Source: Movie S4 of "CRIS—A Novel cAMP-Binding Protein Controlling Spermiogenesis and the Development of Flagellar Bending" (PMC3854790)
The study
The authors identify CRIS, a protein with a cyclic nucleotide-binding domain, make mice lacking it, and examine sperm development, male fertility and the beating of the sperm flagellum.

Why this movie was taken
It is the wild-type recording in an experiment on calcium and the flagellar beat; a companion movie shows a Cris-deficient sperm. The sperm, from the cauda epididymis, was loaded with Diazo-2 ("2-Diazo" on the title card), a cell-permeant, photoactivatable calcium scavenger that binds free calcium after a UV flash (100-200 ms). The cell is gently tethered to the glass in low BSA (0.3 mg/ml); for analysis, cells attached only by the head with a freely beating flagellum were chosen. Single greyscale panel, bright cell on black, no calcium indicator mentioned for this movie. The methods describe dark-field illumination for motility recordings; the caption says epifluorescence microscope. 10× objective plus 1.6× lenses, acquired at 95 frames per second. The file opens with a title card. Playback speed, scale and time of the flash are not stated.

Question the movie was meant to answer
Does the flagellar waveform differ before and after the UV flash, and if so, how?

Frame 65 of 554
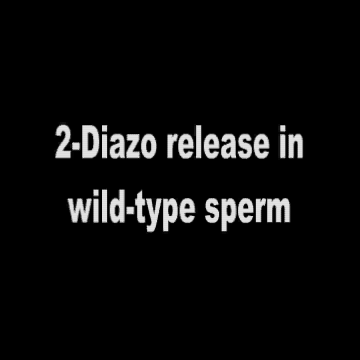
The system is a single mouse sperm from the cauda epididymis, where sperm are mature but not yet capacitated. Its head carries the DNA, and its long flagellum is driven by an axoneme of nine doublet microtubules around a central pair. Dynein motors, fuelled by ATP, slide neighbouring doublets. Because the doublets are anchored at the base and cross-linked, sliding becomes bending, and alternating activity on opposite sides sends bends toward the tip. From other work, cAMP acting through PKA mainly raises beat frequency, while calcium, entering largely through CatSper channels in the principal piece, biases bending to one side and makes the beat asymmetric. CRIS, with its cyclic nucleotide-binding domain, may touch this control, so this wild-type cell is the reference for the mutant.

The experiment asks whether resting calcium shapes the waveform. Despite the card's word "release", photolysed Diazo-2 releases no calcium; it becomes a high-affinity buffer that captures it. If calcium sustains a bend bias, the beat should become more symmetric after the flash; if not, it should change little. UV alone could also disturb the beat.

Only the title card is showing, identifying the wild-type Diazo-2 experiment, so the cell's beat and calcium state cannot yet be judged.

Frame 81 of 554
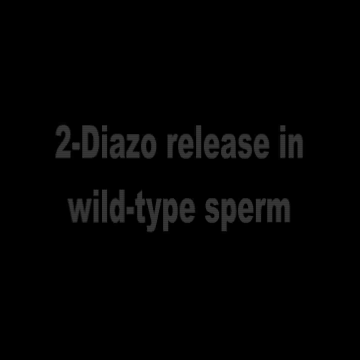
The sperm has not come into view yet: only the title card is fading out, so this interval says nothing about the beat, the calcium level or whether Diazo-2 has been photolysed. The dimming is an editing fade, not a loss of signal from the cell and not the UV flash.

When the cell appears, its beat before the flash will be the baseline, with resting calcium presumably still free to act on the axoneme. The useful measure is how far the flagellum bends to each side of the head's axis over whole beat cycles, since a single frame catches only one phase and can look lopsided even in a symmetric beat. A tethered head also helps here, because it keeps the flagellum's base nearly fixed, although the attachment itself could add some bias to the bending.

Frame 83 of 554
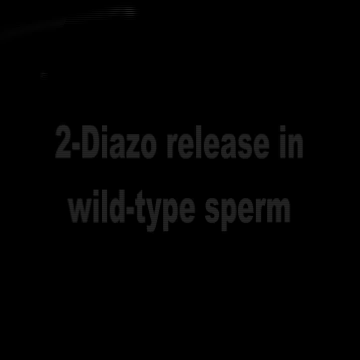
The first part of a cell is probably coming into view: a faint, nearly straight filament with a brighter end, running in from the edge of the field. A sperm would look like this, with a dense head that scatters strongly and a flagellum that grows fainter along its length. It is too dim to say whether the bright end is the head, where the midpiece gives way to the principal piece, or even whether this is the tethered cell to be analysed rather than a neighbour.

The filament brightens only because the title is cross-fading into the recording, so this reports neither calcium nor Diazo-2 photolysis. Its gentle curve is not evidence of a bend bias, since it appears at a single beat phase and in only part of a cell. No bend can yet be followed travelling along it, so the beat before the flash remains unmeasured.

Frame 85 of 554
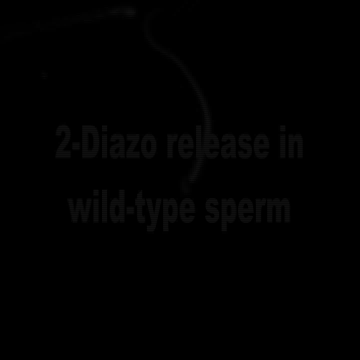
The tethered sperm is now in view and its axoneme is active: the flagellum holds two opposite bends, and both move away from the head between successive frames while the head end stays in place. That fits a bend wave running from base to tip, as dynein-driven sliding switches sides along the axoneme. With only one frame step, a faster beat sampled in between could mislead about the wave's speed. The distal bend also tightens and swings sideways as the proximal one broadens.

The filament seen earlier is a neighbour that barely moves, not this cell. My expectation that the head would be brightest does not hold here either: the basal flagellum, probably the mitochondria-rich midpiece, outshines a dim terminal knob that is probably the head.

The paired bends show alternating activity, but whether one side dominates needs full cycles. Nothing here reveals a flash, so this is probably the pre-flash beat.

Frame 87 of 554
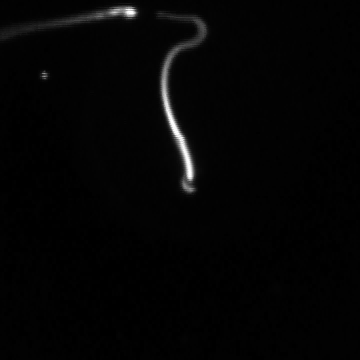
The sperm's axoneme has passed a bend most of the way along the flagellum and reversed the bend behind it. The bend that bowed mid-flagellum to one side moves distally over two successive steps and becomes a tight hook near the tip, while an opposite bend takes its place behind it. Following the same bend through three shapes makes base-to-tip travel more secure than before, although faster motion between samples is still possible. Dynein activity has evidently switched sides, about half a cycle in two movie frames, but without the playback rate this gives no beat frequency.

The distal tightening probably reflects the tapering, more flexible tail, where outer dense fibres thin out. The dim terminal structure is now a small hooked crescent, supporting its identification as the sickle-shaped head; it stays put while the base swings, so the tether lets the cell pivot.

The sudden brightening is the end of the title fade, not evidence of the UV flash. Both bend directions are present, but asymmetry still needs whole cycles.

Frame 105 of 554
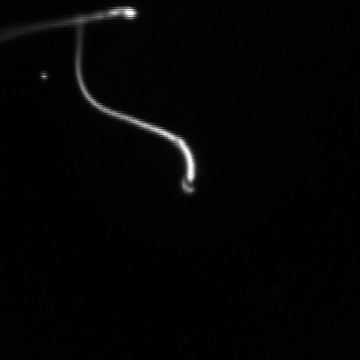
The sperm keeps up its rhythmic beat, with the axoneme throwing the midpiece alternately to both sides, and nothing yet marks the flash or a change of waveform. Sampled every third frame, the bends seem to retreat toward the head and the shapes nearly recur after twelve frames. A true cycle of about four frames would produce that illusion, matching the half cycle seen earlier in two, so base-to-tip travel remains the better reading.

The bright basal fifth now ends at a sharp corner where the flagellum dims. This is probably the annulus, where the mitochondrial sheath gives way to the principal piece, and it strengthens the midpiece identification.

The whole cell is also pivoting about its tether: averaged over the beat, the base of the flagellum has already swung by roughly 40 degrees, and the tail now lies to that side. The lean is therefore mostly orientation. The midpiece does curve slightly more toward the side of the swing, but over whole cycles its two bends differ by less than 10 degrees, too little to call a calcium-dependent bias before Diazo-2 is tested.

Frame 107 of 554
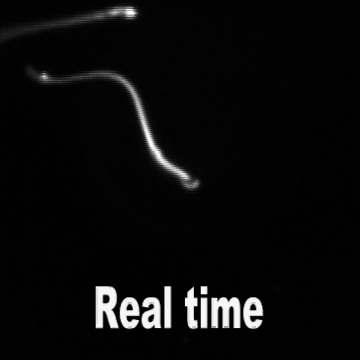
The sperm's axoneme sends a bend from the midpiece into the principal piece while starting an opposite bend at the base. Over two single-frame steps, the midpiece goes from strongly curved to nearly straight to curved the other way, as the released bend moves distally and the bend ahead of it runs into the tip. This supports base-to-tip propagation and again puts about half a cycle in two frames. The "Real time" caption now allows a rough estimate: if playback is about 25-30 frames per second, a four-frame cycle means roughly 6-7 beats per second, unless faster cycles are missed between frames.

The sharp corner beyond the midpiece softens as the bend passes, but a slight kink stays at the same distance from the head. It is therefore probably a structural junction, consistent with the annulus. The head pivots with the midpiece, so some apparent bending is rotation at the tether. The flagellum still leans to the same side, and nothing suggests Diazo-2 has been photolysed.

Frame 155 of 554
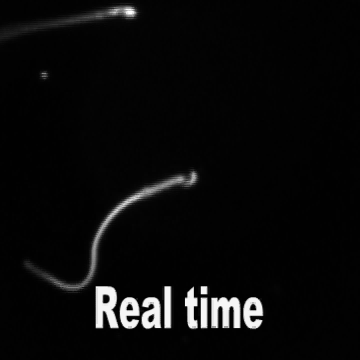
The sperm steadily turns about its tether while the axoneme keeps beating. Averaged over the beat, the base of the flagellum swings the same way throughout, by about 90 degrees in all or 1.7 degrees per frame, and the head's hooked crescent turns with it. The whole cell is therefore pivoting, beyond the wobble of each beat.

A beat whose side forces do not cancel over a cycle exerts a net torque on a head-tethered cell. That could come from a standing curvature, but here the two midpiece bends are nearly equal, about 40 degrees one way and 35 the other. It could also come from unequal timing of the two strokes: in tethered human sperm, turning follows a second harmonic of the beat far better than the mean curvature [PMC5680276]. A twisted attachment or drag near the glass is a further possibility, so the turning alone does not prove a calcium-dependent bend bias.

Sampled every eighth frame, the cell often shows a similar bow beyond the midpiece with an opposite bend behind the tip, which fits a cycle of about four frames. Curvature must be measured relative to the head. No flash or abrupt waveform change is evident.

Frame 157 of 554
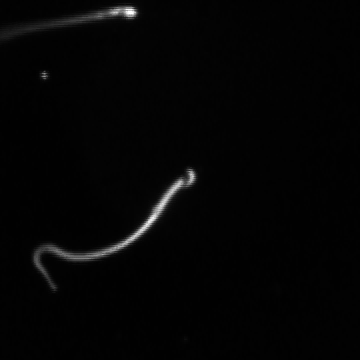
The sperm's axoneme continues its unaltered beat, handing the bend beyond the midpiece to its opposite within two frames. The bow in the middle of the flagellum travels outward and tightens into a hook near the tip, while the older bend ahead of it runs off the end. Behind it a new opposite bend appears as a sharp corner at the probable annulus, then broadens as it enters the principal piece. Half a cycle in two frames again supports the earlier four-frame estimate.

The head's hook gives the body-fixed reference needed now that the cell turns. The new bend appears to be concave toward the hook's open side (pro-hook), and the bow ahead of it away from that side. In other mouse sperm work, raised calcium can exaggerate either bend, depending on its source. Dynein is clearly driving both here; which dominates needs matched phases over several cycles.

The loss of the caption is editing, and nothing indicates Diazo-2 photolysis.

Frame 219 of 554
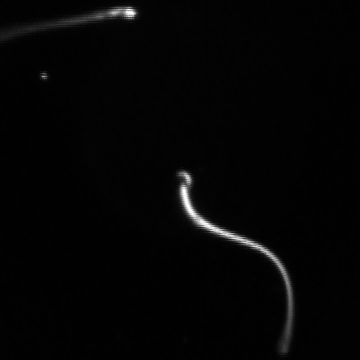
The sperm keeps pivoting in the plane of the glass while its axoneme bends the flagellum both ways. The base of the flagellum swings by about 105 degrees, at nearly the same rate per frame as before, so a persistent torque is more likely than one abrupt turn. The head's hook stays open on the same side, so the cell has probably not rolled over.

The tail sweeps away from the hook's open side. If bends travelling tipward generate headward thrust, a net pro-hook curvature would turn the cell this way, but the measured beat does not show one: midpiece bends reach about 38 degrees to each side, and their average over many cycles is close to zero. Unequal timing of the strokes, a small bias near the tip, tether twist or drag near the glass remain possible. The current frame has an anti-hook bend along the midpiece, with an opposite bend distally.

Samples about ten frames apart often show opposite phases, which fits a cycle near four frames. The interval shows no sustained change of waveform and no visible flash, so Diazo-2's effect is still untested.

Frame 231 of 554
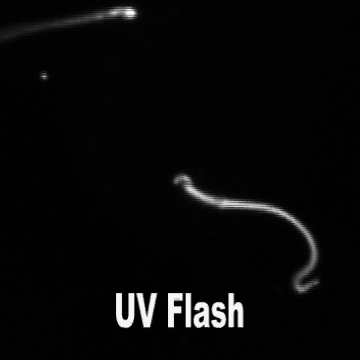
The axoneme is still beating both ways as the caption announces the UV flash, but the field is as dark as before, so the light has probably not come on and this is still baseline. Pro-hook and anti-hook midpiece bends alternate every two frames, with related shapes returning every four. At matched phases the bends lie slightly nearer the head each time, and the older bend lingers as a tight tip hook. That drift fits a cycle slightly longer than four frames. Neither midpiece bend is weakening: each still turns the flagellum through about 35-40 degrees.

Once photolysed, Diazo-2 should capture calcium within milliseconds, although calcium may take longer to leave its axonemal sensors, probably including calmodulin, and CatSper influx could partly refill the pool. A 100-200 ms flash should last about a beat cycle. The cell's turning persists at a similar rate; if calcium sustains it, it should weaken once the light has acted.

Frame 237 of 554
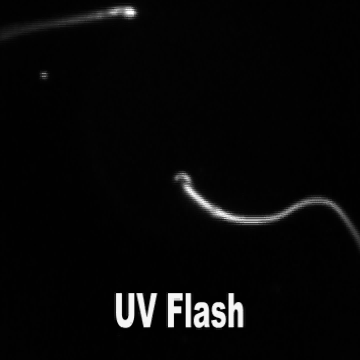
The axoneme keeps its rhythm under the flash caption, and its bends stay within the range seen before. The distal pro-hook bend is shallower than it was one cycle ago, so the tail folds back less and its tip reaches outward, ending beyond the field in the current frame. Bends of this size have come and gone repeatedly in earlier cycles, however. The anti-hook bend, now spanning the midpiece and proximal principal piece, remains strong, and at its peak just before this frame turned the flagellum through nearly 40 degrees. Dynein is therefore still driving both directions.

The background has not brightened, so there is no sign that Diazo-2 has been photolysed, and the shallower distal bend is best read as natural variation. It shows how much one cycle can differ from the next: a response to calcium capture will have to exceed this and last over several cycles. The head and midpiece turn little between neighbouring samples, but averaged over the beat the cell is still pivoting at its usual rate.

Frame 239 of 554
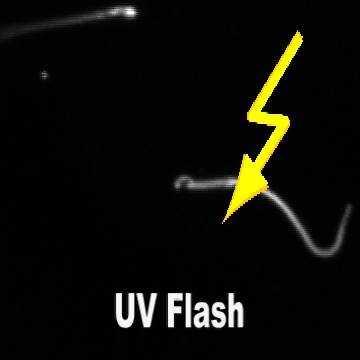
The axoneme completes another half cycle in two frames, with no interruption that could be pinned on Diazo-2. The anti-hook bend that spanned the midpiece and proximal principal piece moves out and tightens near the tip, bringing the tail end back into view. Behind it, dynein activity has switched sides: a pro-hook bend starts just behind the head, then moves to the midpiece's far end, leaving the midpiece nearly straight.

The lightning bolt appears now, but like the caption it is an added label, and the field itself stays dark. Stray ultraviolet light should brighten the background, so the flash has probably not happened yet and this beat still belongs to the baseline.

The bolt hides part of the new bend, so its strength cannot be compared fairly here. Phase-matched pro-hook and anti-hook bends made after the light are the real test.

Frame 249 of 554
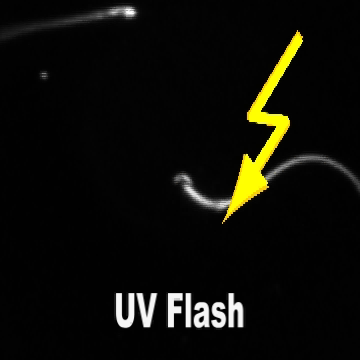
The axoneme keeps propagating bends of both signs, and the field is still dark, so these are probably the last baseline cycles before Diazo-2 is photolysed. Anti-hook bends start in the midpiece, travel out and tighten near the tip, while pro-hook bends form behind them. The first cycle looks shallow, but in the next, at similar phases, the anti-hook bend folds the tail end back more steeply and the pro-hook bow arches higher. The part of the midpiece clear of the bolt still swings about equally to both sides, its anti-hook bend as strong as ever in the current frame.

Similar shapes recur after four to five frames here, and the average over the whole baseline is just over four, so I would not infer slowing.

The cell goes on turning away from the hook's open side, by about 15 degrees over these ten frames. This is close to its earlier rate, so the torque that turns it is still present just before the light.

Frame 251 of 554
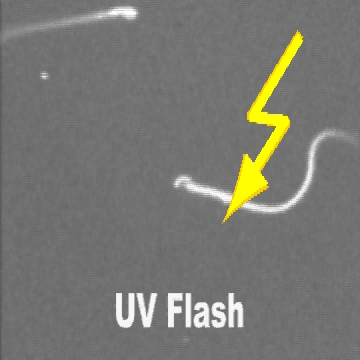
The UV flash that photolyses Diazo-2 is most likely happening now, and the axoneme carries its bends through the first part of it without a pause. Light rises abruptly across the whole field, including where there are no cells, and stays high for both new frames. This is the expected look of stray UV light or UV-excited background, not a calcium signal.

The anti-hook bend leaves the midpiece and tightens in the principal piece, while the pro-hook bend ahead of it sharpens toward the tip and the midpiece nearly straightens. Dynein had set up these bends before the light came on, so their continuing says little about calcium. If calcium capture matters, the first sign should be in new bends forming at the base, probably over the next few cycles.

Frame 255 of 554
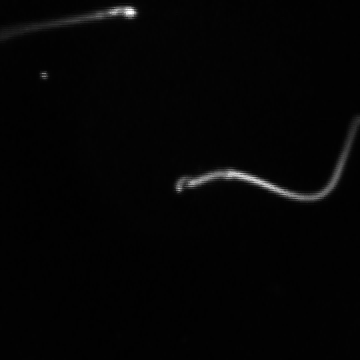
The axoneme beats through the rest of the UV exposure without stalling, and if Diazo-2 has photolysed as intended, the calcium-buffered period starts here. The field-wide brightening ends before the current frame after lasting about five frames. At the playback rate I assumed, that matches the stated 100-200 ms flash.

Dynein initiates a complete anti-hook bend during the light, but its start is weak: it turns the midpiece through about 10 degrees, against roughly 15-25 degrees at the peaks just before the flash. The pro-hook arch that follows in the current frame is as strong as before. At a similar phase three frames earlier the distal anti-hook bend also turned the tail more sharply; now the tail slants outward and leaves the field. This could be calcium capture weakening anti-hook bending at the base, but one cycle, coarsely sampled, is not enough to tell.

Shapes recur after about three frames here instead of four or five, so the beat may be faster. Natural variation, a direct UV effect or uneven frame sampling could also explain this.

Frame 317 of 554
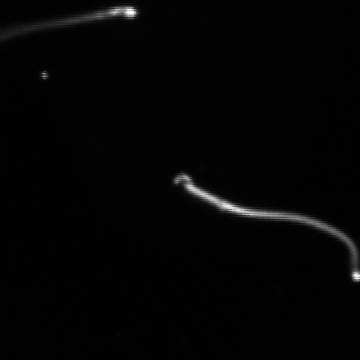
The axoneme now beats one-sidedly at its base. Since the flash, anti-hook bends barely form in the midpiece: they turn it and the start of the principal piece through about 7 degrees on average, against about 40 before, while pro-hook bends there keep most of their strength, about 31 against 37. The change holds over some nineteen cycles and far exceeds the earlier cycle-to-cycle variation. Farther out, the principal piece takes on the opposite bias, with anti-hook bends dominant, and in the outer flagellum the swings are smaller overall, so the tail often reaches outward in gentle S-shapes. Power is not simply lost, because a tight anti-hook bend still reaches the tail end. The cycle shortens from about 4.1 to 3.3 frames, so the beat is probably about a quarter faster.

The turning also stops at the flash and slowly reverses, by nearly 30 degrees toward the hook's open side.

If photolysed Diazo-2 has captured calcium, resting calcium was supporting the anti-hook bend near the head. In other mouse sperm work, calcium released from stores at the flagellar base, as thimerosal is thought to do, promotes anti-hook bending [PMC4440731], which would fit. A direct UV effect remains possible, and calcium is not measured here.

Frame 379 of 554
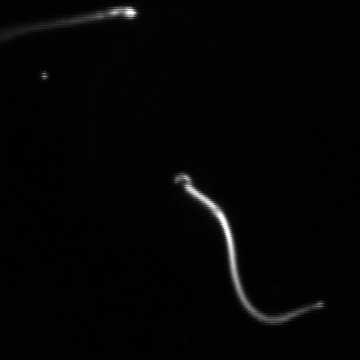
The one-sided beat persists: the axoneme makes strong pro-hook bends in the midpiece but almost no anti-hook ones there, about 33 degrees against 2. Anti-hook bending takes over beyond the annulus, so the average flagellum is a shallow S, curved toward the hook's open side near the head and away from it farther out. In the current frame the midpiece bends pro-hook, while a broad anti-hook bend carries the distal tail back outward. The doublets can clearly still slide in both senses; what has changed is where along the flagellum each bend develops.

The cell continues its slow reverse turn, by about 25 degrees toward the hook's open side. Because the two halves of the flagellum are biased oppositely, the direction of the torque cannot be guessed from either half alone; relaxation of a twisted tether could also turn the cell back.

The rhythm stays faster than before the flash, at about 3.4 frames per cycle against 4.1, which explains why samples ten frames apart often match. That both changes last for many cycles fits a buffer that goes on holding calcium, although UV damage would last too.

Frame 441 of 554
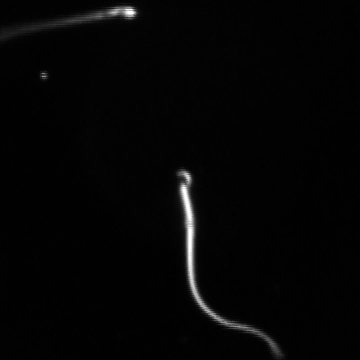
The midpiece begins to recover a little anti-hook bending, although the axoneme still beats one-sidedly at its base. Its anti-hook bends now reach about 14 degrees, still far below the 40 seen before the flash, while pro-hook bends stay near 34. The cycle also lengthens slightly, to about 3.6 frames. Partial return of both is what slow refilling of free calcium past the Diazo-2 buffer could produce, but a cell recovering from UV could do the same.

Anti-hook bending remains strong in the principal piece, where one distal bend turns almost square. In the current frame a shallow pro-hook midpiece leads into an anti-hook bend and then a pro-hook tip. In some samples the tail ends in a bright spot that moves with it, probably the tip leaving the plane.

The cell has turned by about another 20 degrees toward the hook's open side, opposite to its pre-flash direction. The whole midpiece moves with it, so this is pivoting and not just a change of tail shape. The altered balance of bends could drive it, or a wound-up tether could be unwinding.

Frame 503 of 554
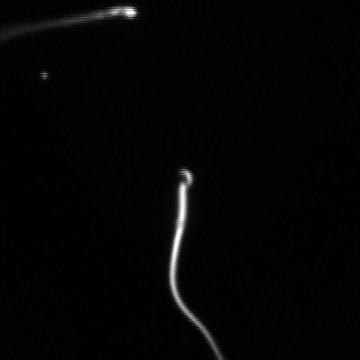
The sperm's reverse turning is fading, while its axoneme keeps the one-sided pattern set up at the flash. The cell moves only about 14 degrees farther toward the hook's open side, half as much as in the first comparable stretch after the flash. Slowing of this kind fits recoil of a twisted tether, though a torque that weakens or meets resistance at the attachment would look the same.

The beat itself is not balanced. In the midpiece, pro-hook bends of about 33 degrees still outweigh anti-hook bends of about 13, and anti-hook curvature still dominates in the principal piece. The recovery seen just before has not gone further, and the cycle holds at about 3.6 frames. If Diazo-2 is responsible, calcium near the flagellar base is probably still low.

Bend strength varies between samples: one flagellum is a shallow, nearly straight S, while two samples later a strong pro-hook bend near the annulus meets a deep anti-hook distal one. Dynein evidently retains the power to bend both ways.

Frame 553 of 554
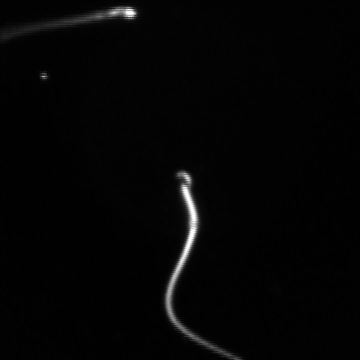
The sperm has settled to within about 10 degrees of one direction, while its axoneme keeps driving bends both ways with the same bias. Samples at one phase show a pro-hook bend at the annulus and a deep anti-hook bend distally, and they nearly superimpose. At the opposite phase the midpiece does bend anti-hook, but only by about 16 degrees, against 35 degrees pro-hook. The reverse turning has ended, and any remaining drift is slightly in the original direction. Recoil of a twisted tether would end like this, and so would a torque resisted by the attachment.

Overall, this wild-type cell kept beating after the flash but lost more than half of the anti-hook bending near its head, shifted anti-hook bending to the principal piece, beat somewhat faster and stopped its steady turning. A beat that swung evenly at its base became biased there, the reverse of the simple expectation that less calcium gives a more symmetric beat. Capture of calcium that supports the basal anti-hook bend could explain it. One cell, without a calcium readout or UV-only control, cannot establish the cause.

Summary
A mouse sperm beats when axonemal dyneins slide neighbouring doublets and alternate sides, sending bends toward the tail tip. Calcium can bias these bends. After the title, this head-tethered cell makes alternating pro-hook and anti-hook bends, nearly equal near its base (about 37 and 40 degrees). A cycle takes about 4.1 frames, roughly 6-7 Hz if the "Real time" playback is 25-30 frames per second and no cycles are skipped. The whole cell also turns steadily about its tether, about 1.7 degrees per frame, with the tail sweeping away from the hook's open side.

The "UV Flash" caption appears at frame 229 and the bolt at 239, but the field brightens only in frames 250-254, so everything earlier is baseline.

Beating continues through the flash, but the waveform changes at once and stays changed. Anti-hook bends nearly disappear from the midpiece, pro-hook bends there persist, and anti-hook bending becomes dominant farther out. The cycle shortens to about 3.3 frames. The turning stops within a few frames of the flash and reverses by about 90 degrees in all, fading by about frame 503. Calcium capture by Diazo-2 could explain the change, but calcium was not measured.

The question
Yes, the waveform differs. Before the flash (frames 87-238), the midpiece and start of the principal piece swing about 40 degrees anti-hook and 37 pro-hook. After it (255-317), they swing about 7 degrees anti-hook and 31 pro-hook. Recovery is slight: about 14-16 degrees anti-hook by 380-553. In the principal piece the average curvature shifts the other way, from near balance to about 30 degrees anti-hook. The change lasts over dozens of cycles and exceeds the earlier variation, and the visible flagellum is not shortened, so tilting out of the plane is an unlikely cause. Bends still travel from base to tip.

The basal beat therefore becomes less symmetric, by selective loss of the anti-hook bend. In the companion recording of a Cris-deficient sperm, a similar loss of basal anti-hook bending follows its flash, so the response does not appear to require CRIS. With one cell of each kind and no UV-only control, calcium capture is plausible but unproven.

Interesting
1. The flash removes mainly the anti-hook bend near the head. In other mouse sperm work, thimerosal, thought to release calcium from stores at the flagellar base, induces anti-hook bending, while CatSper activation induces pro-hook bending [PMC4440731]. Diazo-2 may therefore be removing stored basal calcium. I am confident of the change, less of the cause. UV-only and Diazo-2-free controls and a calcium indicator would test it.

2. Turning and bend bias do not match simply. This cell turned steadily while its basal bends were nearly equal, and the Cris-deficient cell turned the other way about its hook before its flash, yet both lost basal anti-hook bending and stopped. In tethered human sperm, turning follows the beat's second harmonic more than its mean curvature [PMC5680276]. Curvature kymographs from the original 95 frames per second recording could test this; the movie samples the beat too sparsely. Tether recoil may explain the reversal.

3. The beat quickens by about a quarter after the flash and stays somewhat faster (about 3.6 frames per cycle late on). Confidence is moderate, because there are few frames per cycle. Calcium-deficient medium slows the beat of mouse sperm [PMC4354980], so this may be a UV effect, or follow from the smaller bends.

